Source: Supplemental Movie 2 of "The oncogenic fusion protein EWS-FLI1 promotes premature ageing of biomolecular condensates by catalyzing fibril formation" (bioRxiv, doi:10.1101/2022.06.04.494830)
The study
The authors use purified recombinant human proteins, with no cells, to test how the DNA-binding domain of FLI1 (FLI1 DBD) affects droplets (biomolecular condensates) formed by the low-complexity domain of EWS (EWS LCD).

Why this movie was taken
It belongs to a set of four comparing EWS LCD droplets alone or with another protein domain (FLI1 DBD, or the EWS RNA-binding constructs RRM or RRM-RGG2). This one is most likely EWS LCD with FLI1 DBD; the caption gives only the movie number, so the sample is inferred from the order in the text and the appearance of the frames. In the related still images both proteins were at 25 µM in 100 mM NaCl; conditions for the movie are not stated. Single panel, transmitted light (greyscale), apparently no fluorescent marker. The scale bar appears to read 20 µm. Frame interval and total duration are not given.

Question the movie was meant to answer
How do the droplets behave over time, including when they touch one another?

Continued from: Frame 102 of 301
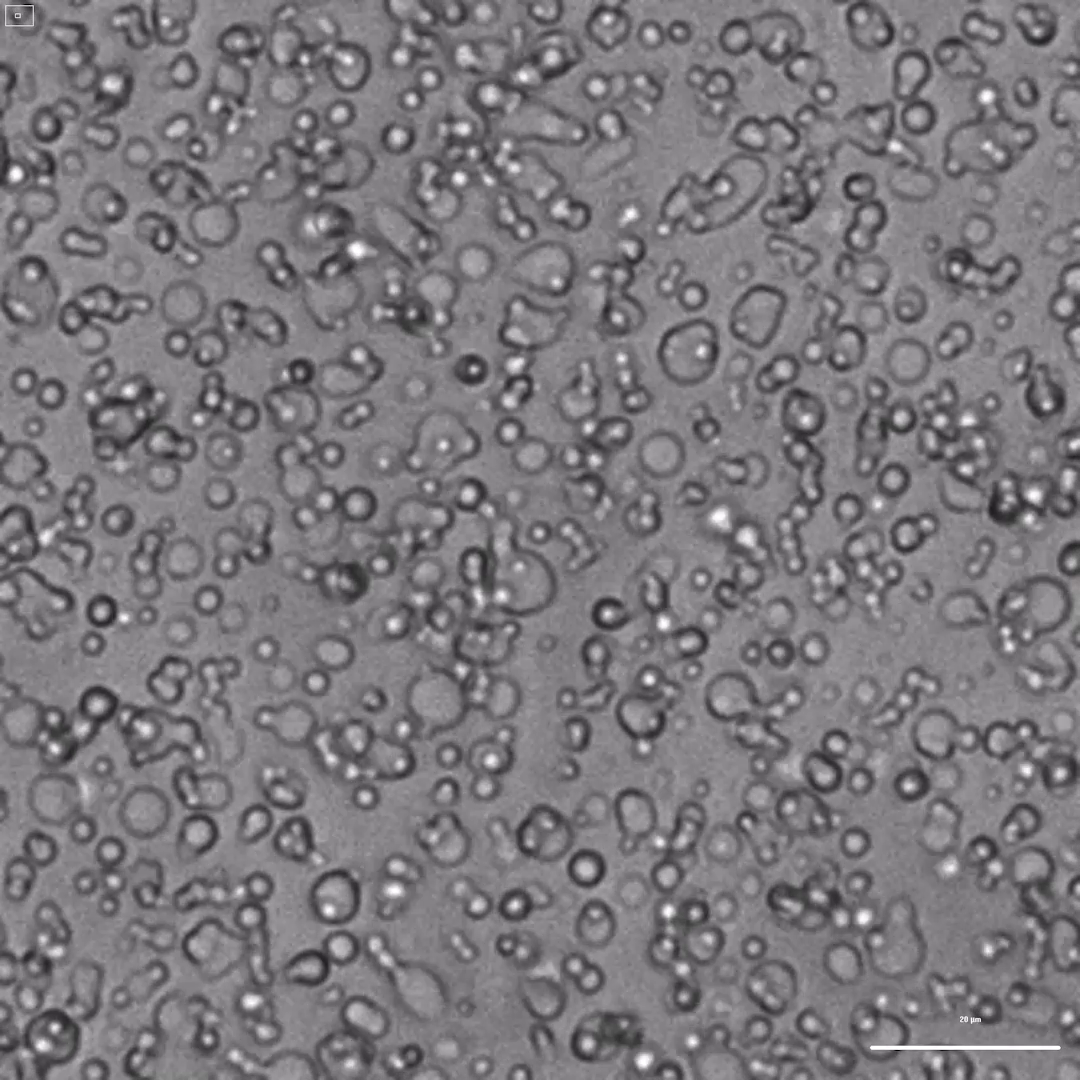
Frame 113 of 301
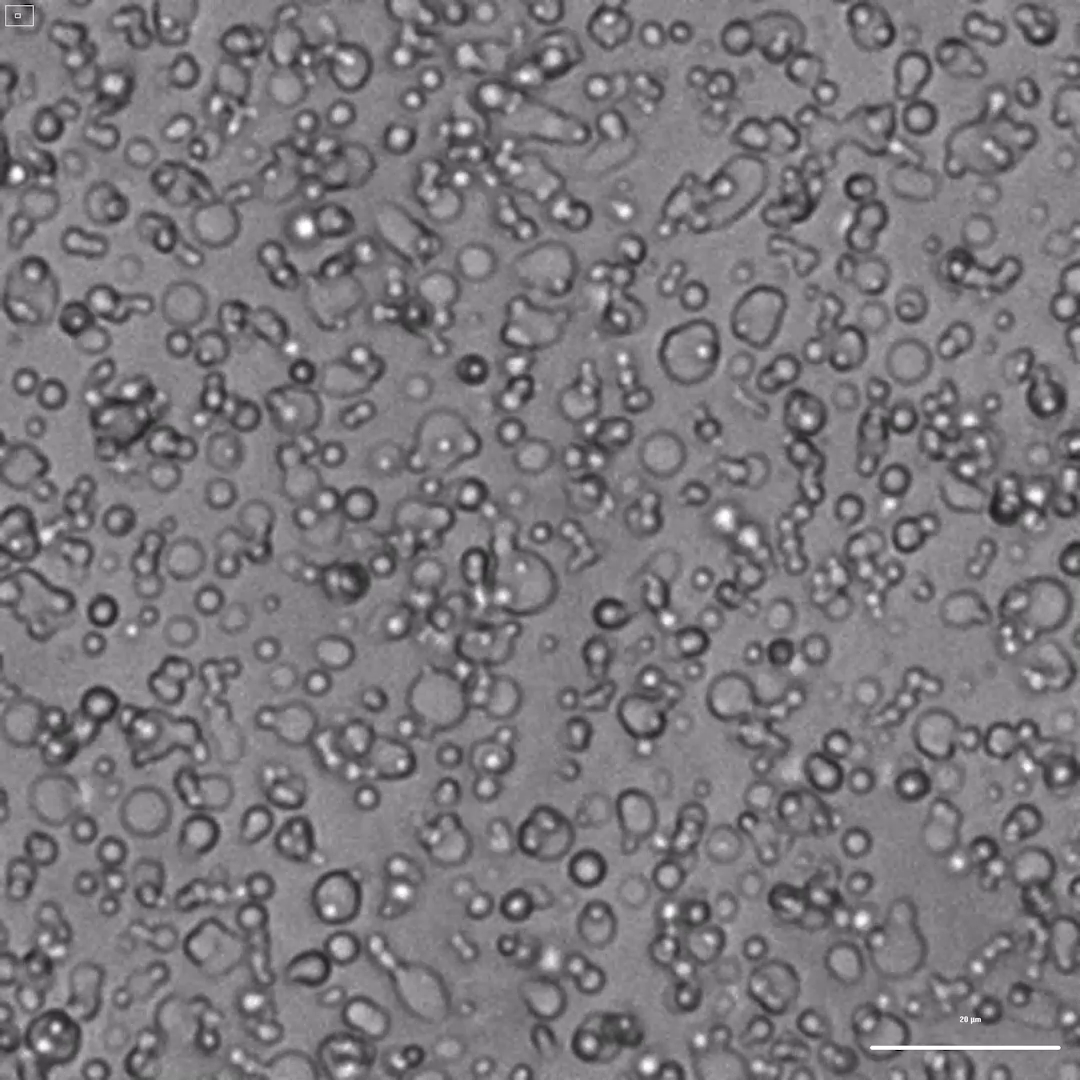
Mobile droplets are still exploring the settled layer, and the settled condensates show no measurable relaxation: the teardrops, necked chains and large neighbouring droplets right of centre keep their outlines.

In the upper left, the bright droplet is now clearly separate from the ringed one, lying against its left side. The ringed droplet has not enlarged, so the earlier overlap did not merge them. Above the scale bar, the small branched cluster opens into a line: its bright, blurred end droplet swings outward by about frame 111 and trails the other two lobes. The lobes move together but stay distinct, which suggests they adhere without flowing into one body. Because part of this cluster is still mobile, adhesion to the glass alone is a weak explanation for its lobed shape, and slow flow within the protein network becomes more likely. FLI1 DBD may contribute, but nothing here isolates its role.

The bright droplet beneath the pale two-lobed body remains distinct, so that contact still shows no coalescence. Another blurred droplet brightens just above a round condensate below centre, probably a new arrival rather than fusion.

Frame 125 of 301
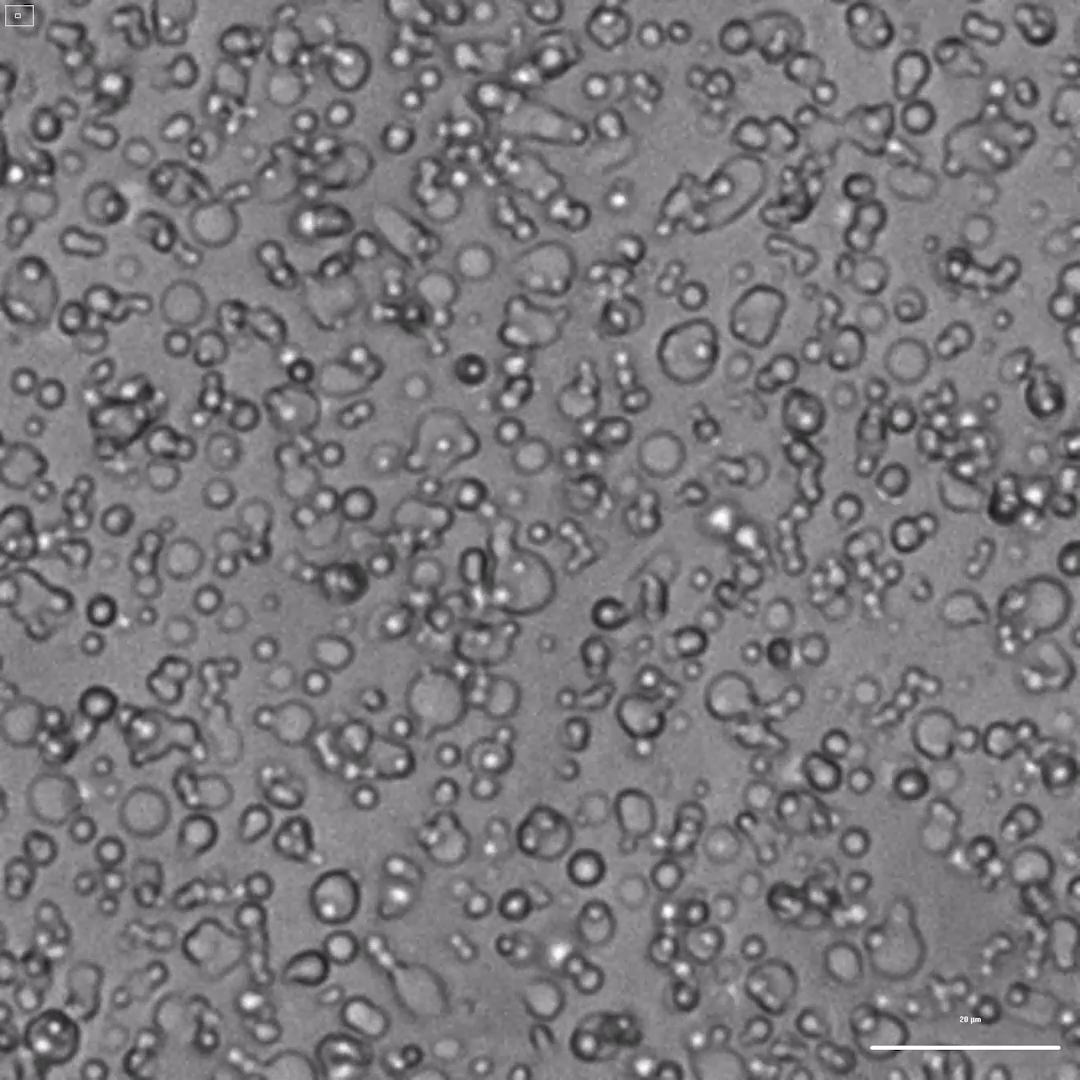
Mobile droplets are now being captured by settled ones, and the joined bodies do not round up. The clearest case is just below and right of the centre, where a bright droplet lies at the lower end of a leaning, oval condensate. Between about frames 114 and 119 it dims and becomes the oval's new end. The body straightens into an upright, parallel-sided rod nearly 5 µm long, and keeps that form to frame 125. The smooth sides suggest the two may have partly fused, but the rod has not shortened toward a sphere, as a freely flowing droplet should.

Two other captures have the same outcome. Left of the teardrop near the scale bar, a bright droplet closes on a smaller one by about frame 119 and the two remain a dumbbell. Above the scale bar, the line of three lobes draws in its end droplet and by about frame 120 lies sharply focused as a bent chain, probably now on the glass. Adhesion thus precedes any rounding, consistent with an LCD network that rearranges slowly, although the glass may now help hold the shapes.

In the upper left, the bright droplet dims and begins to overlap its ringed partner, giving one elongated outline that need not be fusion. The bright droplet beneath the pale two-lobed body is still there and still separate. A role for FLI1 DBD stays untested here.

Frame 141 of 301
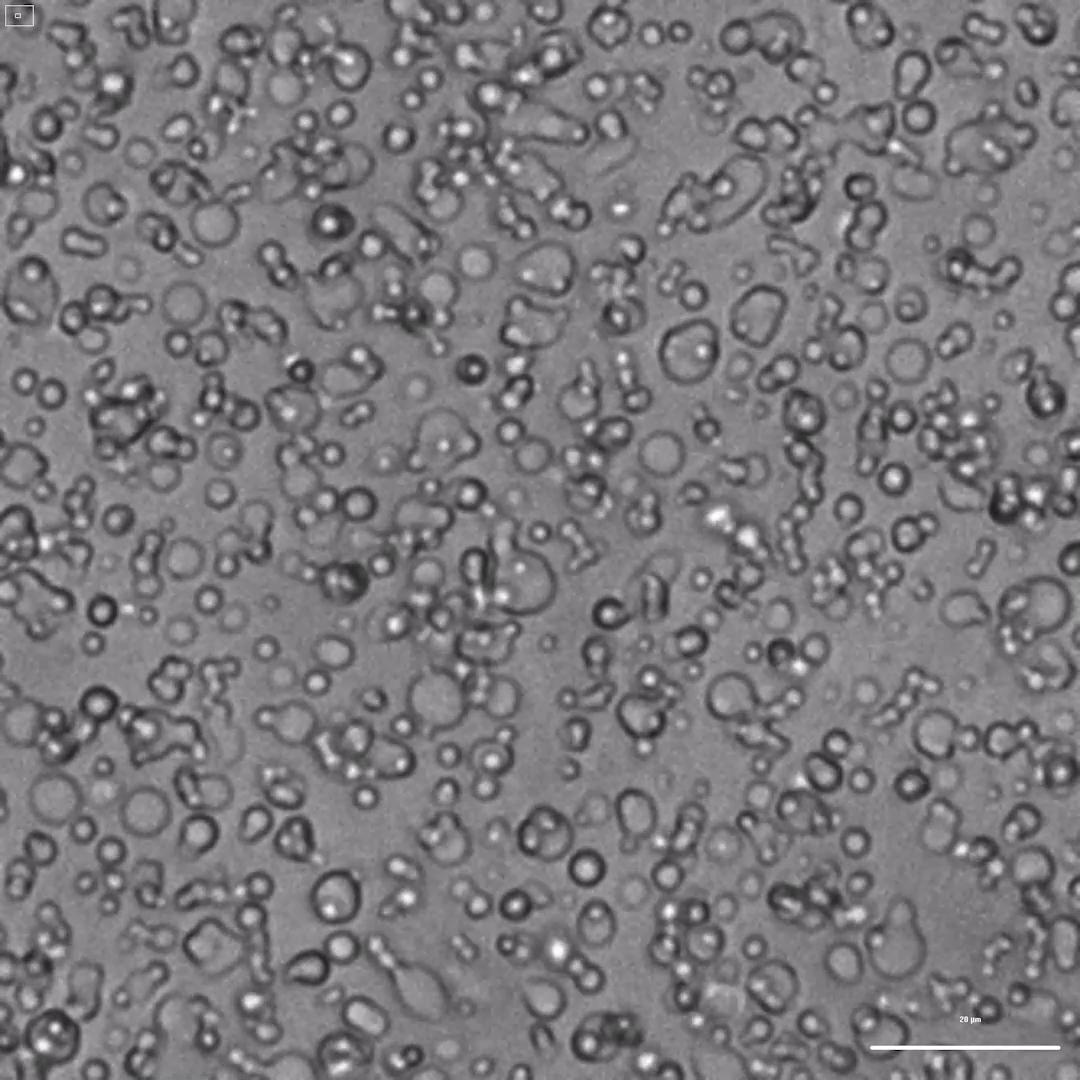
A mobile droplet passes over a settled one in the upper left, and the two only look like a single round body. The bright droplet moves from the left side of its ringed partner to the lower left by about frame 128, then lies over its middle from about frame 136, giving a dark rim around a bright centre to frame 141. The rim keeps its earlier place and its diameter of a little over 3 µm. Stacking explains this most simply. A small droplet would enlarge its host too little to measure, so the rim alone does not exclude fusion, but a fused droplet should also lose its separate bright centre, and that remains.

The same arrangement appears right of centre, where a bright droplet that had been beside a round condensate shifts over its middle by about frame 130 and stays distinct. Droplets can therefore lie over one another for many frames without visibly coalescing, whether they touch or not.

The bodies joined in the previous interval hold their shapes: the rod near the centre, the dumbbell by the teardrop and the bent chain above the scale bar do not shorten. Older chains, teardrops and large neighbours also show no measurable relaxation. FLI1 DBD's contribution remains unresolved.

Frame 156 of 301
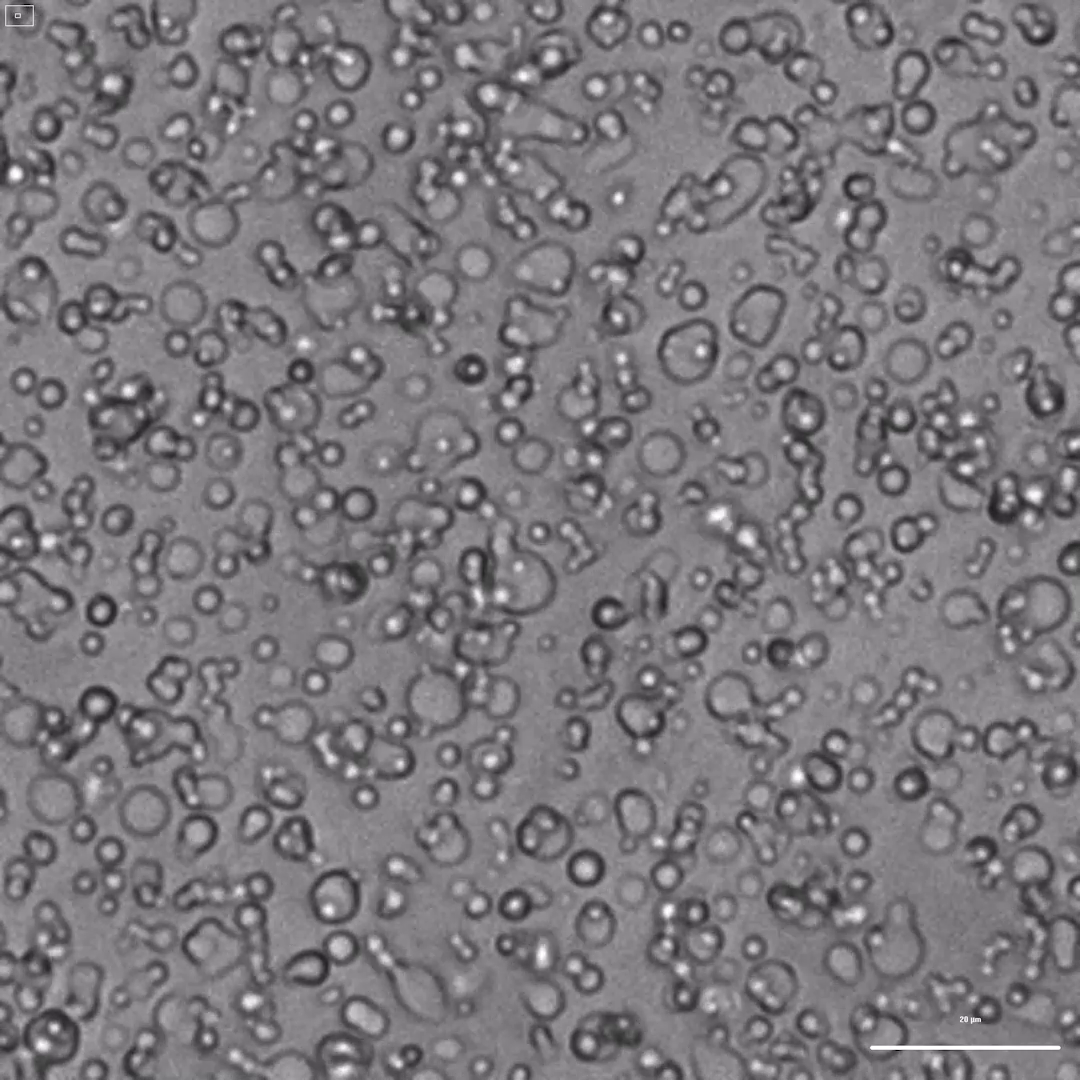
The bright droplet over the upper-left ringed one emerges on its far side, so the two had stacked and not fused. It stays over the middle to about frame 144, then appears by about frame 146 as a separate lobe at the lower edge of the ringed droplet and remains there to frame 156, close to another round droplet. Having come from the left side, it has crossed its host without being taken up, and a fully merged liquid droplet would not give it back. Touching is not proven, but if the droplets did touch, their LCD networks did not exchange quickly enough to join during the crossing.

Something similar begins below and right of centre, where a small bright body lying between a dark droplet and a pale one starts to move onto the pale one from about frame 150. Below centre, a small blurred spot slides down beside a faint elongated body, while a bright droplet nearby shifts and ends as an upright, elongated body, most simply a lobed cluster turning. None of these shows fusion.

The recently formed rod, dumbbell and bent chain keep their shapes, as do the older chains, teardrops and large neighbours. Adhesion to the glass may also hold them, and FLI1 DBD's contribution stays unresolved.

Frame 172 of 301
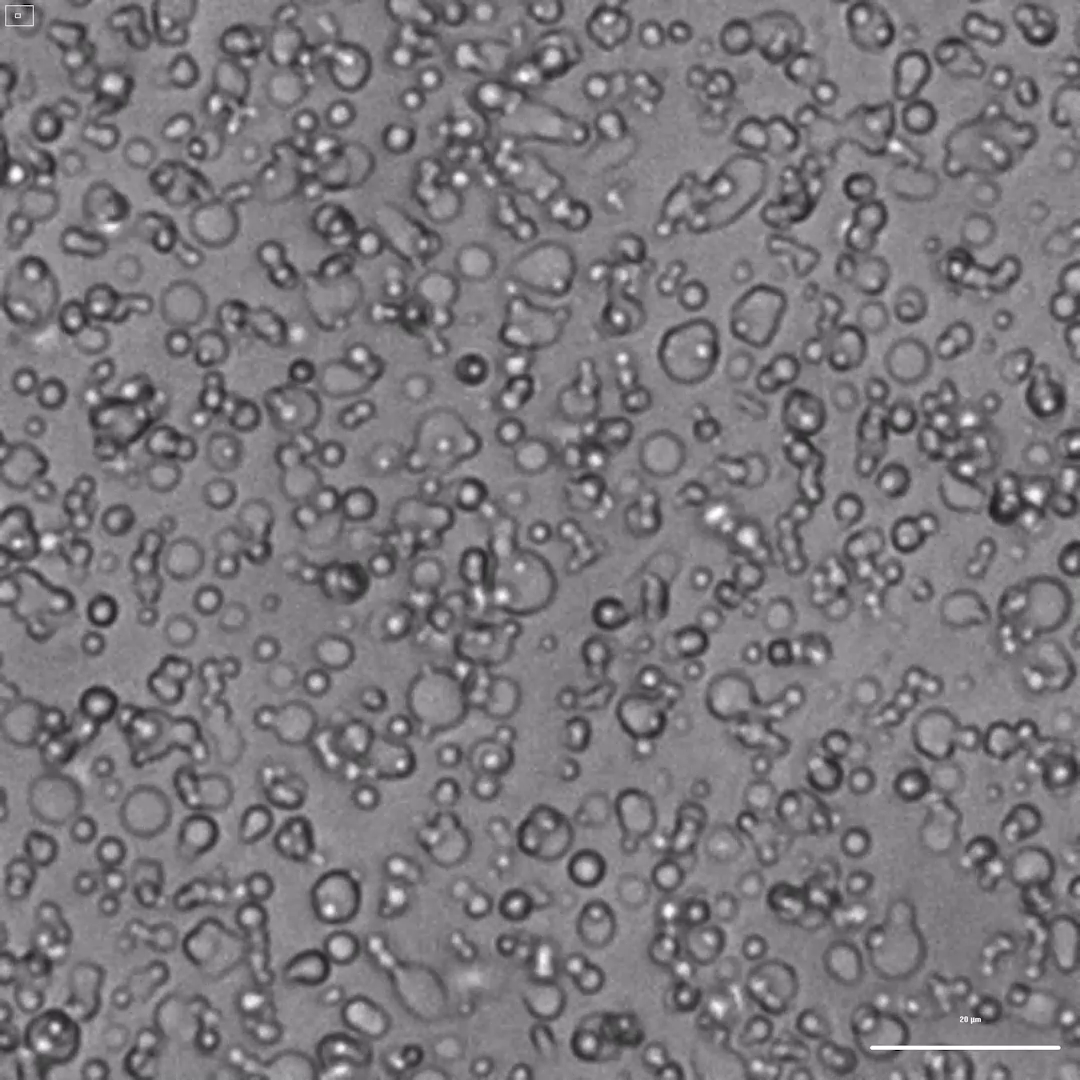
Mobile bodies are tumbling and climbing over settled droplets, and none is visibly absorbed. The bright, elongated body below centre rocks almost in place: it shows two lobes by frame 159, tilts and looks more compact around frames 167 to 169, then stands upright as a rod again. That reversal fits rotation and not fusion. If the lobes are joined, the LCD network relaxes slowly compared with the rocking, although the body may also be tethered to a neighbour or the glass.

Below and right of centre, a bright blurred droplet lies against a large ringed condensate, then from about frame 164 moves over its upper left rim and looks dimmer and smaller there. The condensate neither enlarges nor gains a lobe, so the droplet has probably climbed onto it and not merged. Nearby, the small bright body has moved from beside the dark droplet onto its pale partner, so the three now look like a short row of lobes with one droplet lying over another.

Settled chains, teardrops, the rod near the centre and large neighbours show no measurable relaxation, leaving network viscosity and surface adhesion, and any FLI1 DBD effect, unseparated.

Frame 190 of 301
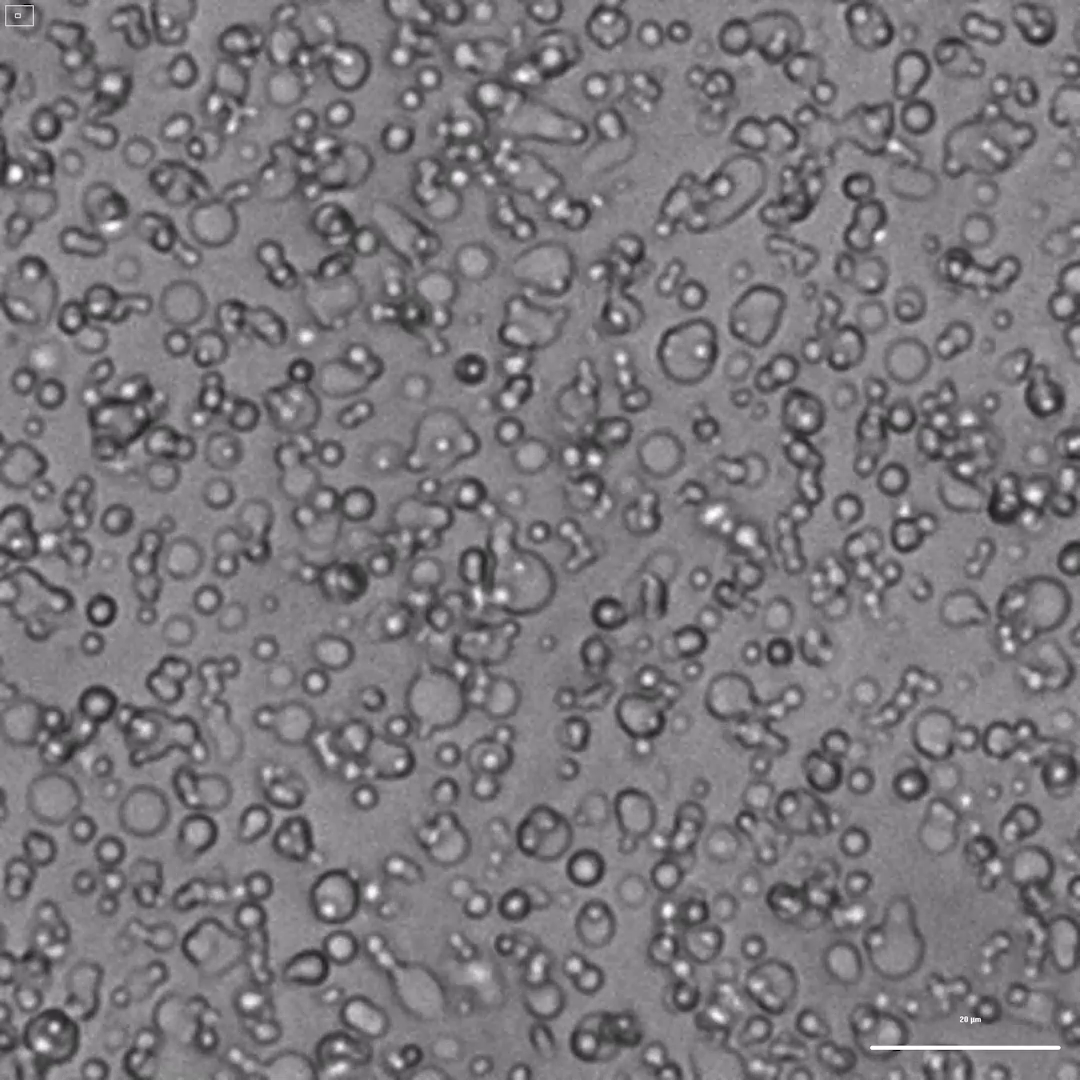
Droplets that looked joined are shifting from one neighbour to another, which weakens visual closeness as evidence of contact, while the settled condensates show no measurable relaxation. Below and left of centre, a bright, blurred droplet leaves a smaller neighbour's lower side and ends beside a large ringed condensate without visibly merging. Either the two merely overlapped at different heights, or their contact was weak enough for drift or Brownian motion to break.

Right of and below centre, the small bright body now lies across the pale droplet, so that droplet looks like a tilted, striped body and a gap opens between it and its dark neighbour. The row of lobes at frame 172 was therefore not one firmly joined chain. Close by, the droplet that climbed onto the large ringed condensate lies over its middle around frames 176 to 188 while the condensate's outline stays the same, again without uptake.

The rocking rod below centre dims and gives way to a few small lobes near a rounder droplet, consistent with a lobed cluster turning or settling. Slow flow within the LCD network remains plausible for truly joined bodies, but adhesion to the glass and any FLI1 DBD contribution remain unseparated.

